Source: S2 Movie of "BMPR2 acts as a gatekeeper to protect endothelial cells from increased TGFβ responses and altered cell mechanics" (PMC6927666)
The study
The authors used CRISPR/Cas9 to mutate one copy of BMPR2, a BMP receptor gene linked to pulmonary arterial hypertension, in the human endothelial line EAhy926. They compare mutant and wild-type cells for BMP/TGFβ signalling, cell mechanics and handling of extracellular matrix.

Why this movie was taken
It follows living cell layers given fibronectin, a matrix protein, in solution. Left panel: BMPR2wt (wild type). Right panel: BMPR2deltaE2 (exon 2 skipped, giving a receptor with a truncated extracellular part). Red is rhodamine-labelled fibronectin added to the medium at 20 µg/ml; grey is phase contrast, showing the cell bodies. Cells were seeded and kept with the fibronectin for 6 h, then a chosen region was filmed by wide-field microscopy for 6 h, one picture every 5 min, at 37°C and 5% CO2. No clock is printed. Scale bar 10 µm.

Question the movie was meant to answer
Where is the added fibronectin in each cell type, what form does it take, and how does it change over time?

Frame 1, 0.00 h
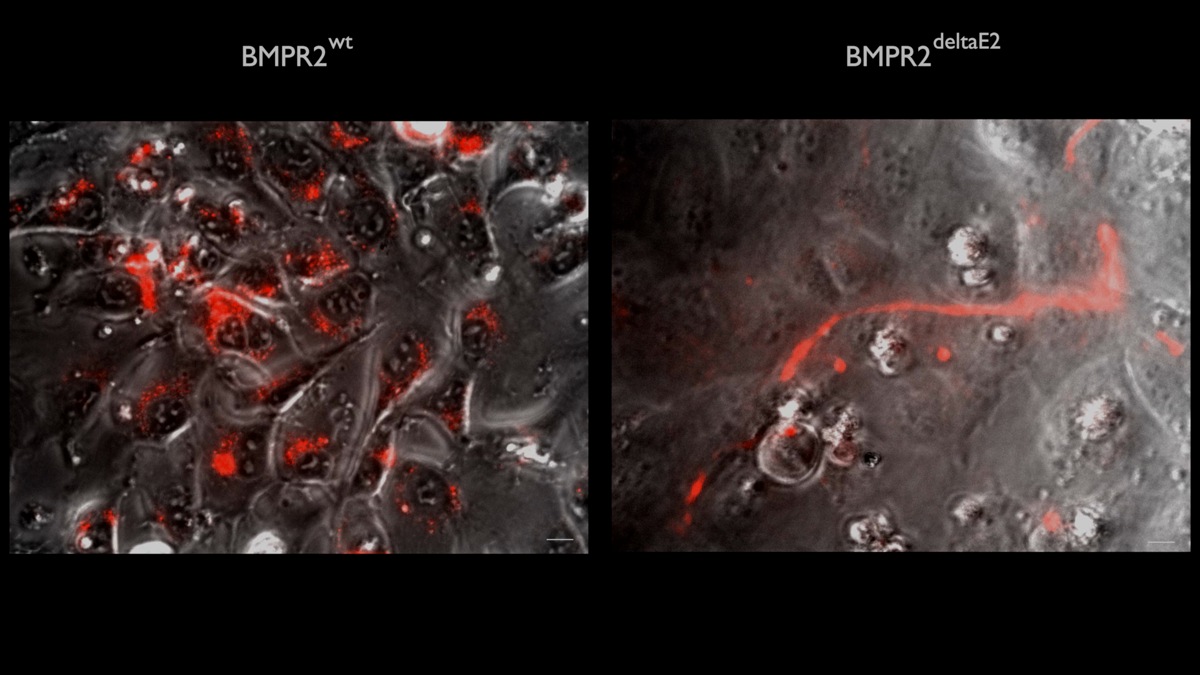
These endothelial cells meet soluble fibronectin and can handle it in two main ways. From other work, integrins, chiefly α5β1, bind the fibronectin dimer, and actomyosin pulling through them stretches it, exposing sites that let molecules join into insoluble fibrils (PMC5741729). Alternatively, endothelial cells internalise integrin-bound fibronectin and recycle the integrin to the surface (PMC5122980), and some cargo may be degraded in lysosomes. Fibrils also help store latent TGFβ, so a BMPR2 defect that alters signalling and mechanics could shift this balance. The movie asks where the labelled fibronectin goes in each genotype.

After 6 h of exposure, the two layers already differ. Wild-type cells hold most of their fibronectin as fine grains gathered beside or curving around the nuclei, which stay dark. This is probably endosomal and lysosomal cargo; a few cells carry larger, denser masses that could be packed vesicles or surface aggregates, since wide-field imaging cannot separate inside from on top. No long fibres run between these cells.

In the BMPR2deltaE2 layer, fibronectin instead forms a thick, continuous cable about 140 µm long, spanning several cells, with shorter strands nearby and few perinuclear grains. That form suggests extracellular assembly, probably under cell traction. Bright, rounded bodies, perhaps detached, dividing or dying cells, sit over this layer. One frame cannot show whether the cable is growing, stable or under tension.

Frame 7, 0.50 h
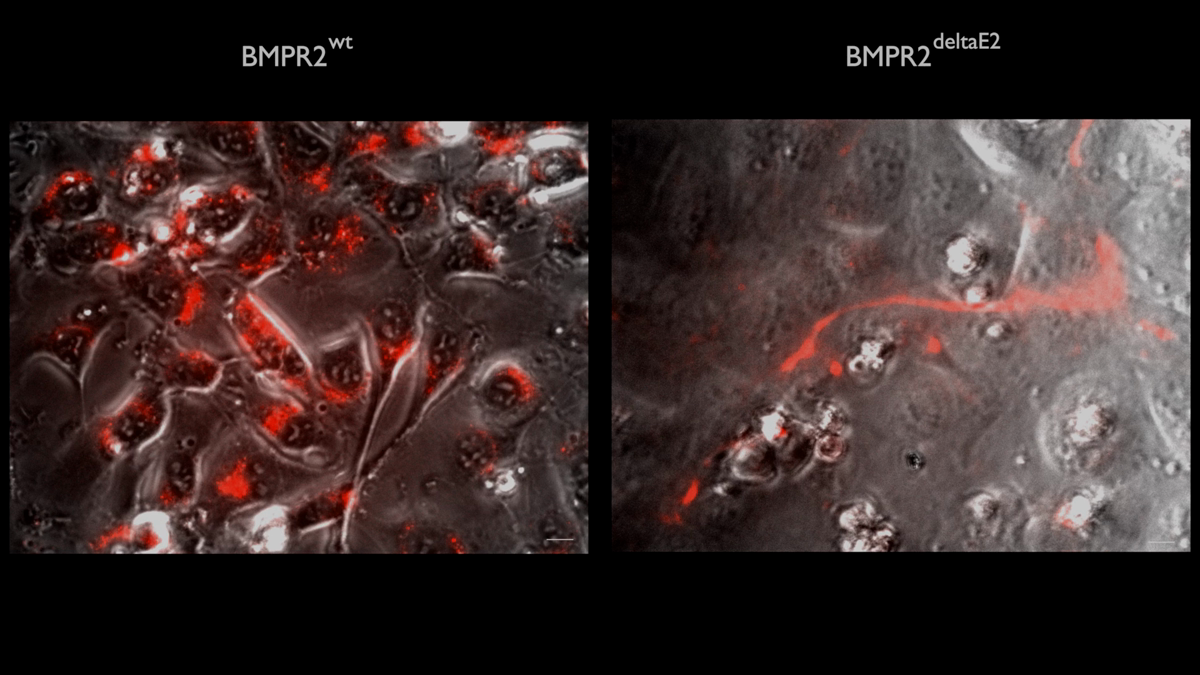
The wild-type cells remodel their shape and contacts quickly, and their fibronectin travels with them. Cell edges ruffle and shift within minutes, and the heavily loaded cell near the centre narrows into a strip with a straight, phase-bright edge, its grains still packed around the nucleus. Other cells also keep their clusters beside the nucleus as they move, and no fibre is left behind or drawn out between neighbours. This strengthens the case for vesicular cargo, though it does not show whether the cargo is being degraded or recycled.

The BMPR2deltaE2 cable instead keeps its course, as expected for anchored matrix. Its bent end gradually spreads into a broader, fainter wedge while a phase-bright ridge sharpens beside it. Cells there are probably pulling the bundle apart into a sheet, but new deposition or a focus change could contribute. Beyond the other end, a smooth rounded cell about 23 µm across cleaves within one 5 min step, by 0.25 h, into two adjoining lobes of similar size. This is probably cytokinesis, since blebbing would fit so even a split less well; the mutant cells here therefore also divide beside the cable.

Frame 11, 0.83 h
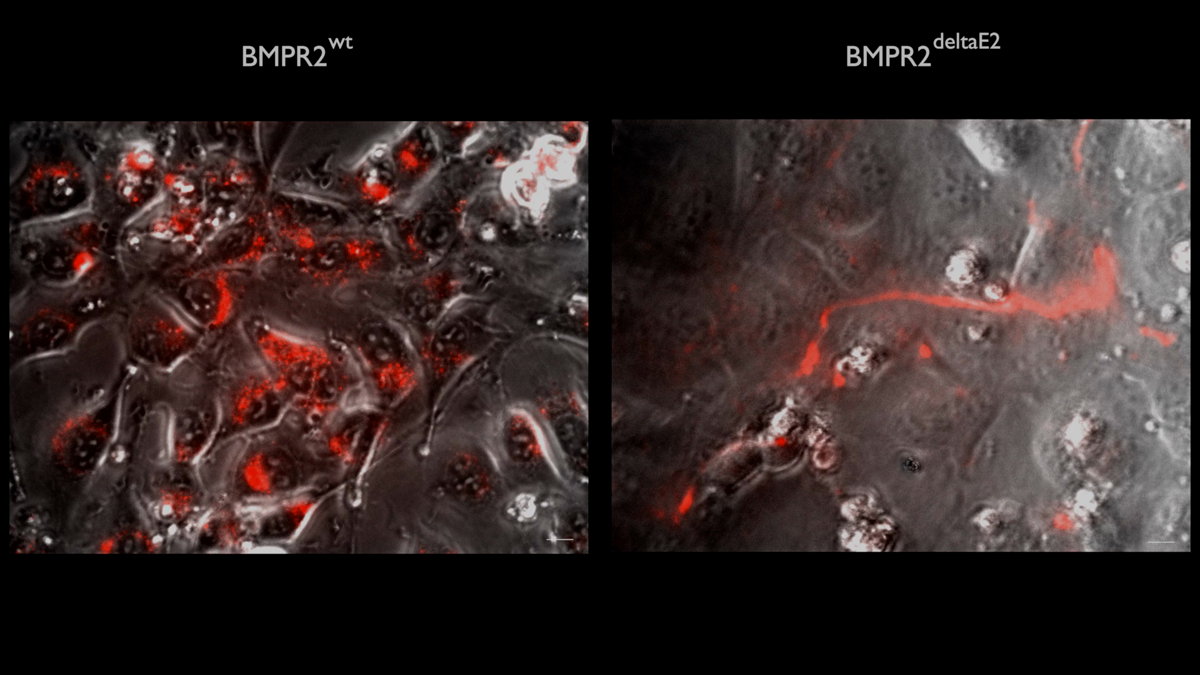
The wild-type cells keep their fibronectin while changing shape, and the cargo rearranges with the cell body. The heavily loaded strip-like cell relaxes into a broad triangle as its straight edge shortens and tilts, and its grains fan out around the nucleus. Its neighbour first draws up a tight, phase-bright border, then flattens, and its compact cluster loosens into separate grains. Two other cells hold dense masses that mould into crescents against the nucleus. This favours packed vesicles over rigid surface aggregates. Thin processes with bulbous tips look like retraction fibres, yet none carries a fibronectin fibril. One cell rounds into a thick bright ring by about 0.67 h and becomes a lobed mass at 0.83 h, through mitosis or blebbing death.

The BMPR2deltaE2 cable persists but deforms: its free arm swings into a sharper corner, and the wedge draws in to a narrower hook. The earlier spreading has therefore not continued into a sheet. Attached cells probably shift tension along a flexible, anchored bundle; no clear growth is visible. The pair left by the probable division loses its rounded form, and one daughter elongates beside a short fibronectin strand by 0.83 h, as post-mitotic cells re-attaching would.

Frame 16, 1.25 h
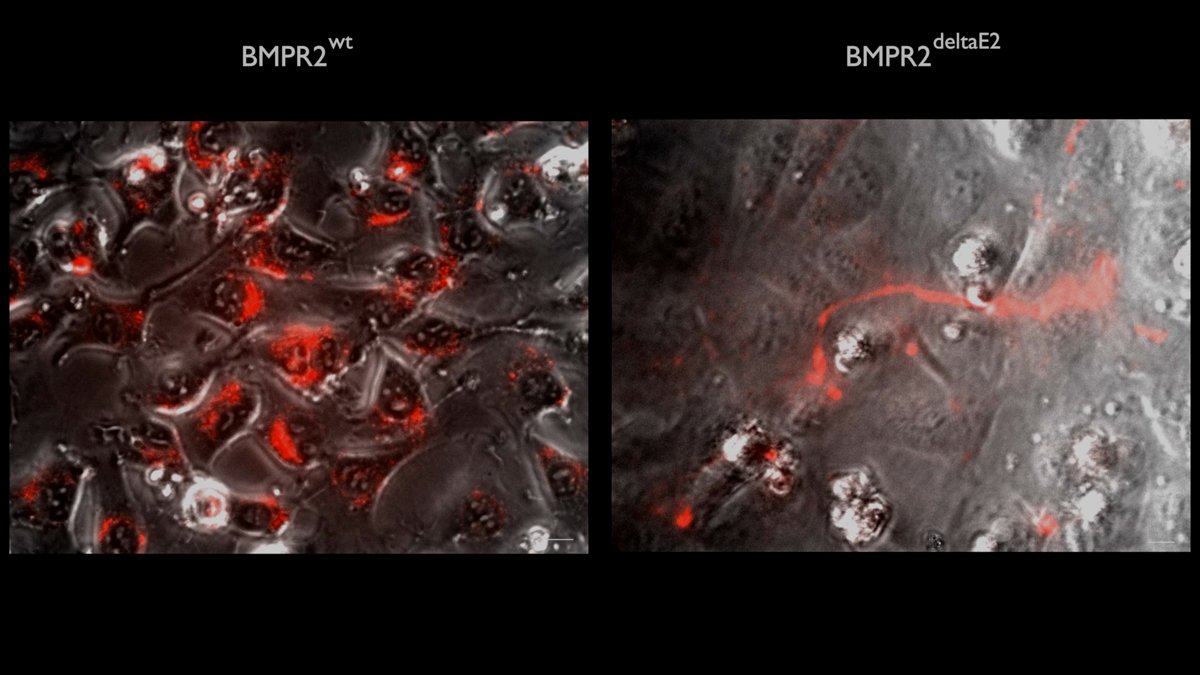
The wild-type layer keeps rearranging while its fibronectin stays with individual cells. The heavily loaded triangular cell contracts into a compact, rounded shape by about 1.17 h, its cargo drawn around the nucleus, then begins to spread again. Above it, one cell's clump becomes a thin crescent hugging the nucleus, while another's grains gather mostly at one nuclear end. Such redistribution fits vesicles carried by the cytoskeleton and squeezed by changing cell shape, although transport and passive displacement cannot be separated here. A cell low in the layer rounds into a bright ring around some fibronectin; division or death remains possible.

The BMPR2deltaE2 cable persists but bows more in its middle, and its hooked end broadens again into a diffuse, grainy fan. The earlier narrowing was therefore reversible, probably reflecting shifting cell traction, though focus may contribute. A separate elongated fragment shortens into a compact spot, perhaps after losing tension or being gathered by a cell. No clear cable growth is visible.

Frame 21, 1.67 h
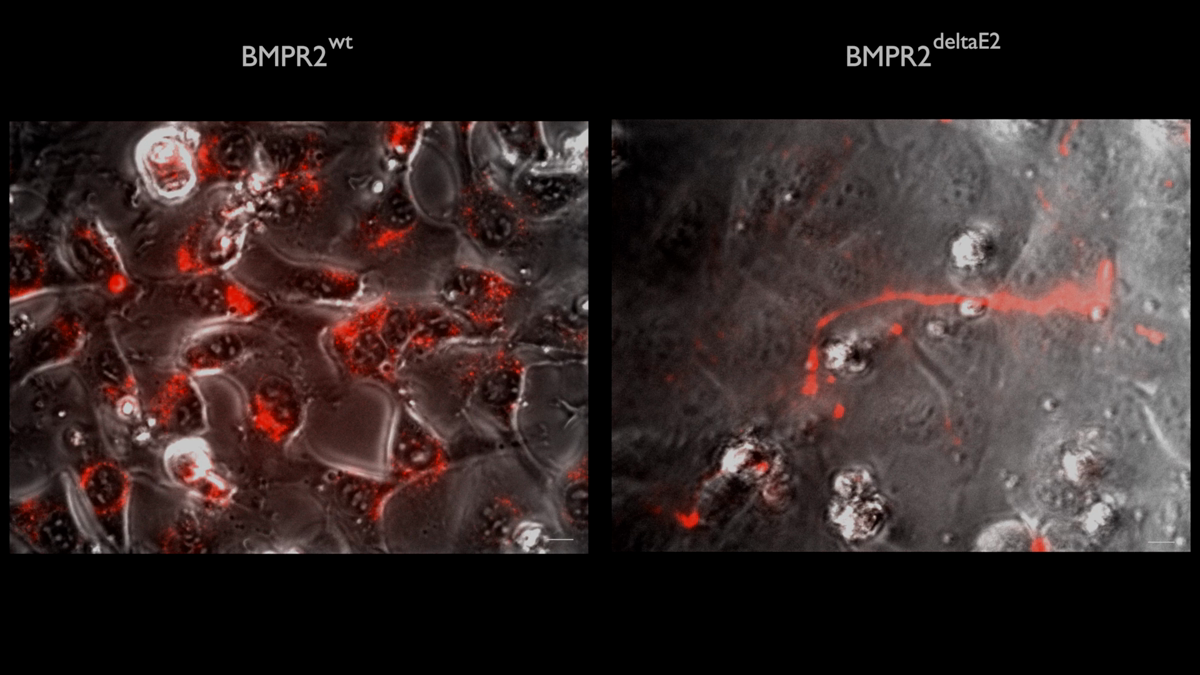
The wild-type cells change shape again without giving up their fibronectin. Near the top, one cell draws in its edges and rounds into a phase-bright ring by about 1.58 h, keeping its label inside. Mitotic rounding is plausible, but chromosomes are unlabelled and no daughters have formed. The dense crescent lower down loosens into grains, as packed vesicles could, whereas a neighbouring nuclear cap stays compact. The heavily loaded "cell" now shows two nuclear outlines, so it may be binucleate or two touching cells; its cargo shifts mainly to one side of them. No fibrils appear.

The BMPR2deltaE2 cable straightens as its middle bow flattens, while its broad fan condenses into a denser band with a sharp hooked end. The nearby fibronectin spot moves steadily toward it. Renewed cell traction could explain both, although sharper focus may exaggerate the condensation. The cable behaves as flexible, tethered matrix, again without clear lengthening.

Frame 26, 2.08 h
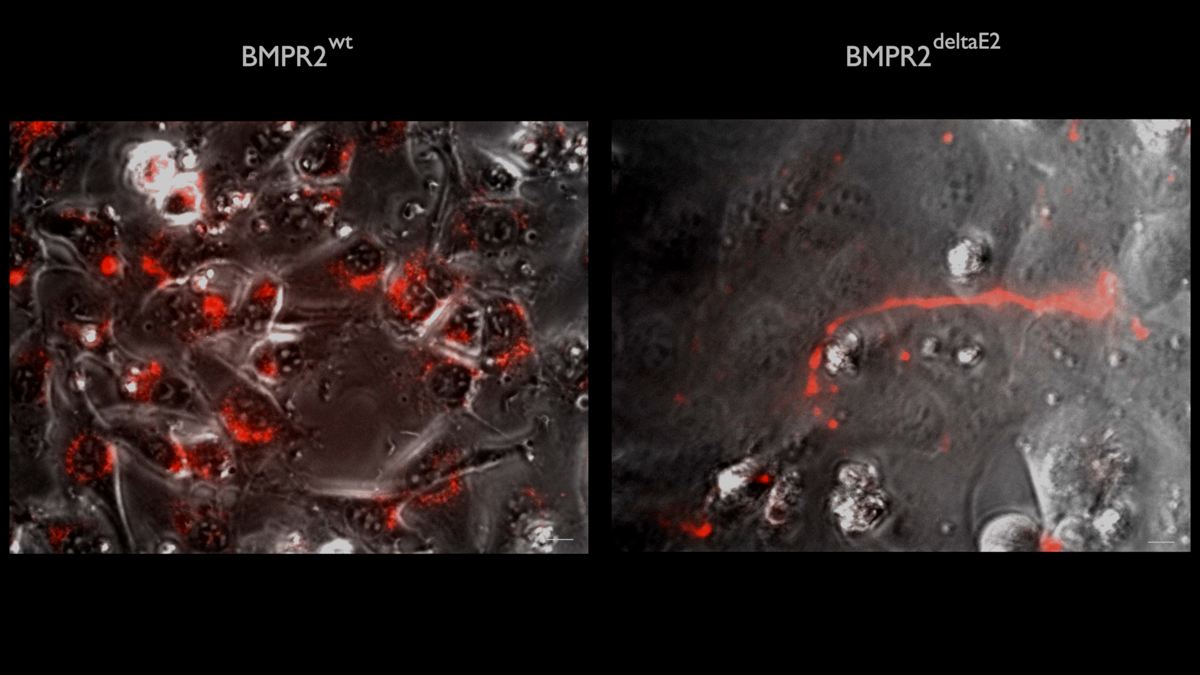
The wild-type cells divide and pull apart without releasing their fibronectin into matrix. The phase-bright ring near the top splits into two rounded bodies by 1.75 h, both associated with label. This supports mitosis over death, with cargo probably partitioned between daughters. The bright cell low in the layer flattens and darkens between about 1.75 and 1.92 h, its grains returning beside a nucleus, so it was not dying. A long central cell loses its far attachment and retracts after about 1.92 h, carrying its clump along. The straight strands left behind are probably retraction fibres, without label, and the gap beyond widens.

The BMPR2deltaE2 cable keeps its anchored course. Its broad end blurs, then reappears narrower with a shorter hook, while a separate fragment comes close to its tip; incorporation is possible but unproven. The small spot beneath now drifts away, so its earlier approach was not steady recruitment. Reversible traction or cell motion fits better than continuous cable growth.

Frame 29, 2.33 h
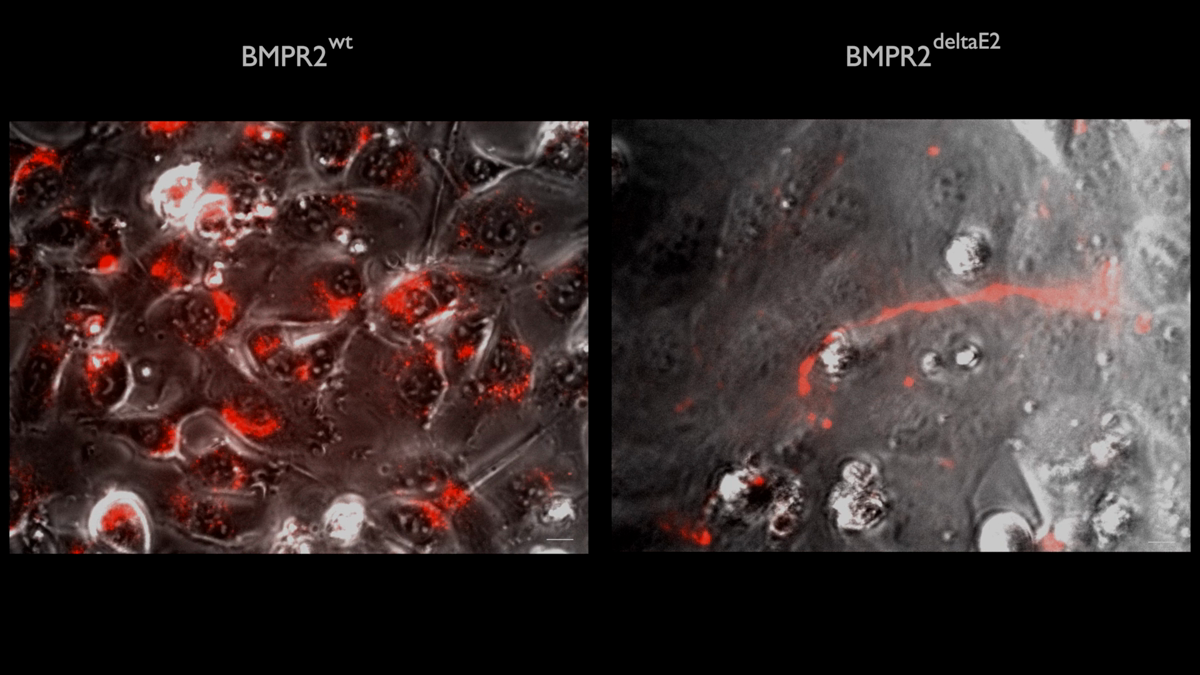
The wild-type cells contract in turn and carry their fibronectin with them. Low in the layer, a flat cell with grains ringing its nucleus becomes a phase-bright sphere by 2.17 h, probably after detaching its edges, and draws its label into one central mass. It stays round through 2.33 h without dividing, so early mitosis and strong contraction both remain possible. Nearby, grains gather into denser nuclear crescents, while one cell border pulls up into an arch around a label-free space. The two bodies formed by the earlier division remain rounded and have not visibly respread. The retracted central cell settles against its neighbour, and its unlabelled strands disappear, so retraction again leaves no fibronectin fibril behind.

The BMPR2deltaE2 cable stays anchored but its middle arches and it becomes thinner and fainter beside the rounded body at its bend. Local stretching could thin the bundle there, although defocus could also dim it; actual breakage is not established.

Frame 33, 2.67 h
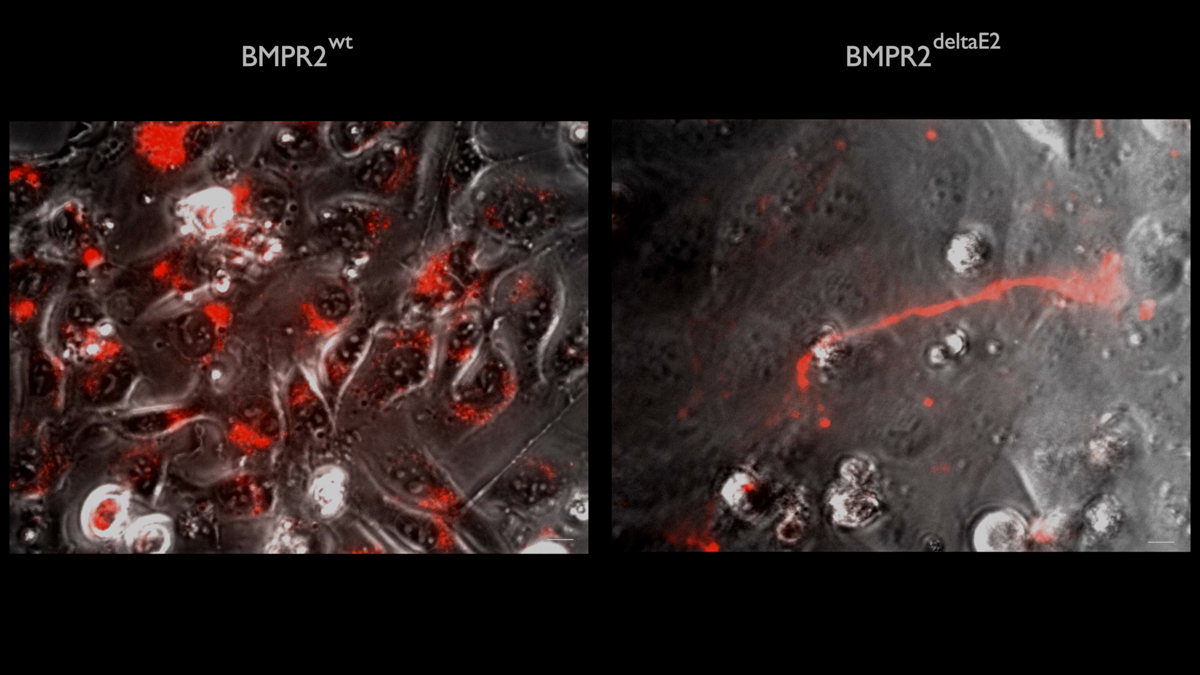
The wild-type cells complete another probable division and pull away from neighbours, still keeping their fibronectin. The low sphere that had been rounded since 2.17 h becomes two adjoining bright bodies by 2.67 h, favouring mitosis over simple contraction; label is clear in only one, so uneven partitioning is possible, although the bright halo could hide some. Near the earlier division, a flattened nucleus with a fibronectin cap emerges beside the rounded body, perhaps a respreading daughter, but a neighbour sliding past would look similar. Centrally, two cells lose their shared straight edge from about 2.50 h and draw downward into narrow shapes with their clusters intact, as if an adhesion released under tension. A heavily loaded cell or aggregate also moves into view at the top.

The BMPR2deltaE2 cable remains continuous past the bend, so its earlier dimming was not a break. Its long arm straightens and sharpens while the far end spreads into a wedge again, consistent with renewed tension, though focus may contribute.

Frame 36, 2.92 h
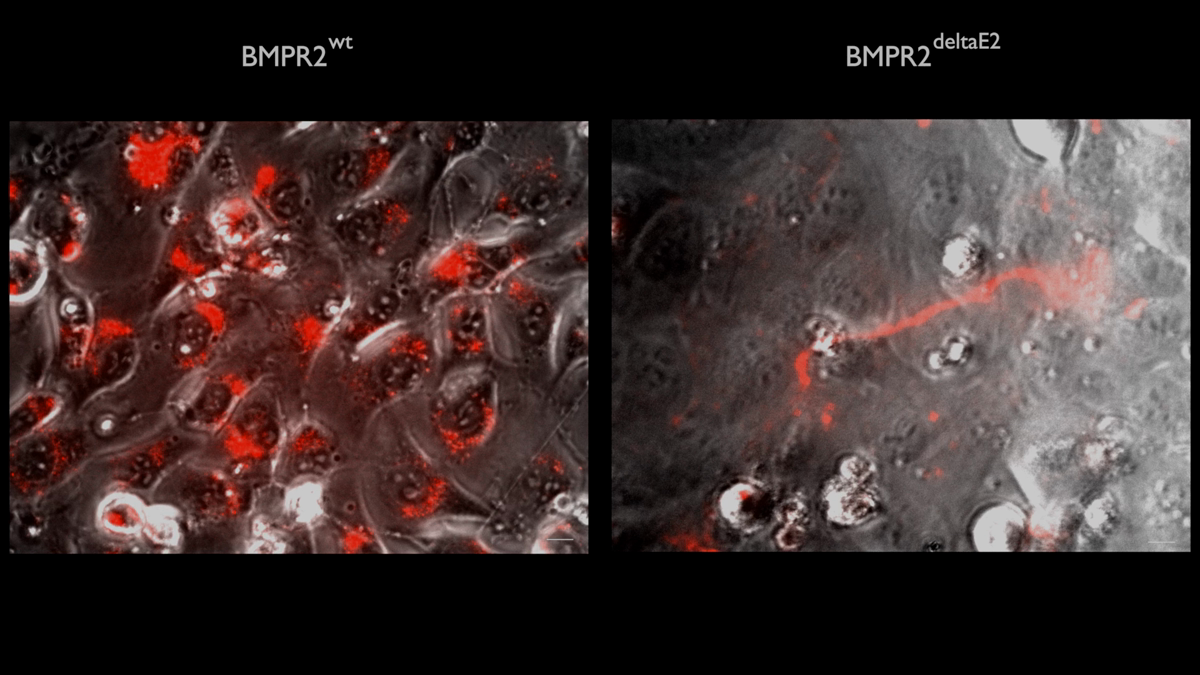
One wild-type pair loses its rounded form without clearly respreading, while other cells keep their fibronectin as they move. The phase-bright body left near the top after the earlier probable division loses most of its glare by 2.75 h and is a lower, ring-like form among bright granules by 2.92 h. It could be a daughter trying to flatten, but the granules make blebbing or damage as likely. Label is now visible within its outline, where the halo had hidden it. At the layer's far edge another cell becomes a thick bright ring from about 2.83 h, suggesting new rounding. Nuclear crescents keep their caps as neighbours slide past, and fine unlabelled strands between separating cells again show no fibronectin fibril. The low pair remains rounded.

The BMPR2deltaE2 cable holds its course and bend, but arches beside its wedge, which becomes more diffuse. Local slackening or cell movement underneath could do this; the brightening phase background and possible defocus make its apparent fading poor evidence for matrix loss.

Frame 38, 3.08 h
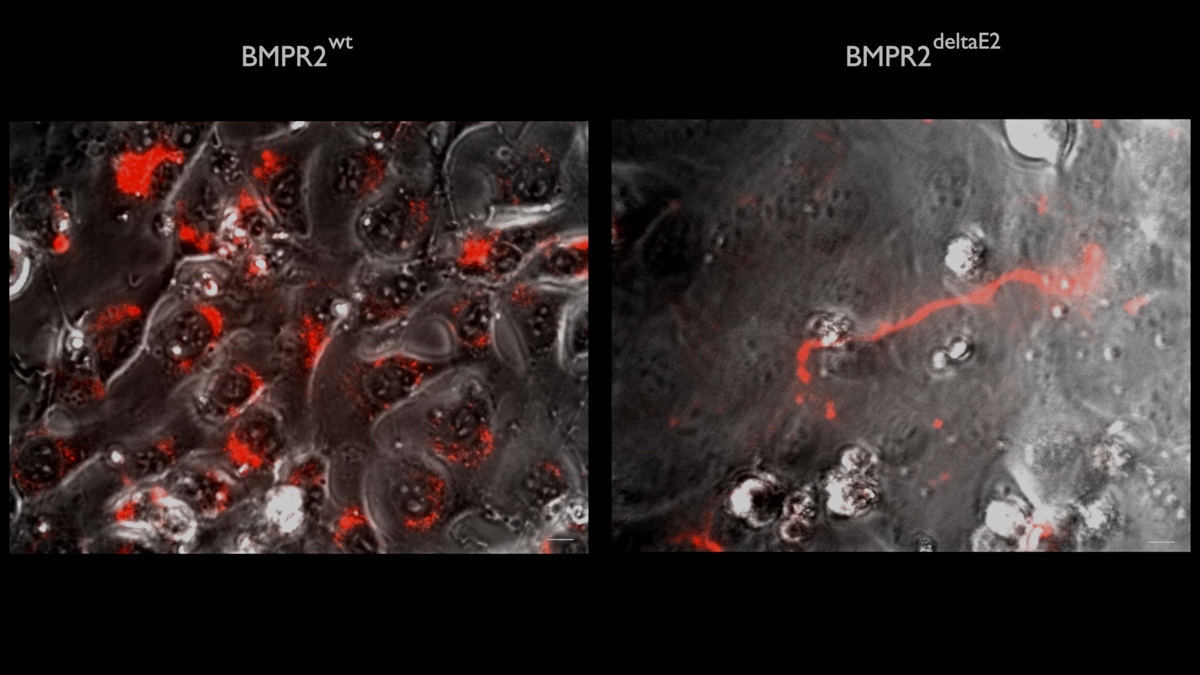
The wild-type cells keep reshaping their borders while holding their fibronectin. The label-carrying body of the low pair loses much of its glare by 3.00 h and its outline loosens by 3.08 h, probably the start of post-mitotic flattening; its partner still looks rounded. The body left by the earlier probable division near the top breaks up into bright granules interspersed with label, so blebbing or death now fits it at least as well as respreading. Toward the layer's edge, a curved border between two cells is lost by 3.00 h, and the neighbour's nuclear cap relaxes into a looser arc, while other caps stay compact. No fibril is drawn out.

The BMPR2deltaE2 cable keeps its path, and its blurred wedge reappears at 3.08 h as a narrower, hooked band. The cable and the phase image sharpen together, so refocusing probably contributes alongside any renewed traction. This confirms that the recent fading was not matrix loss.

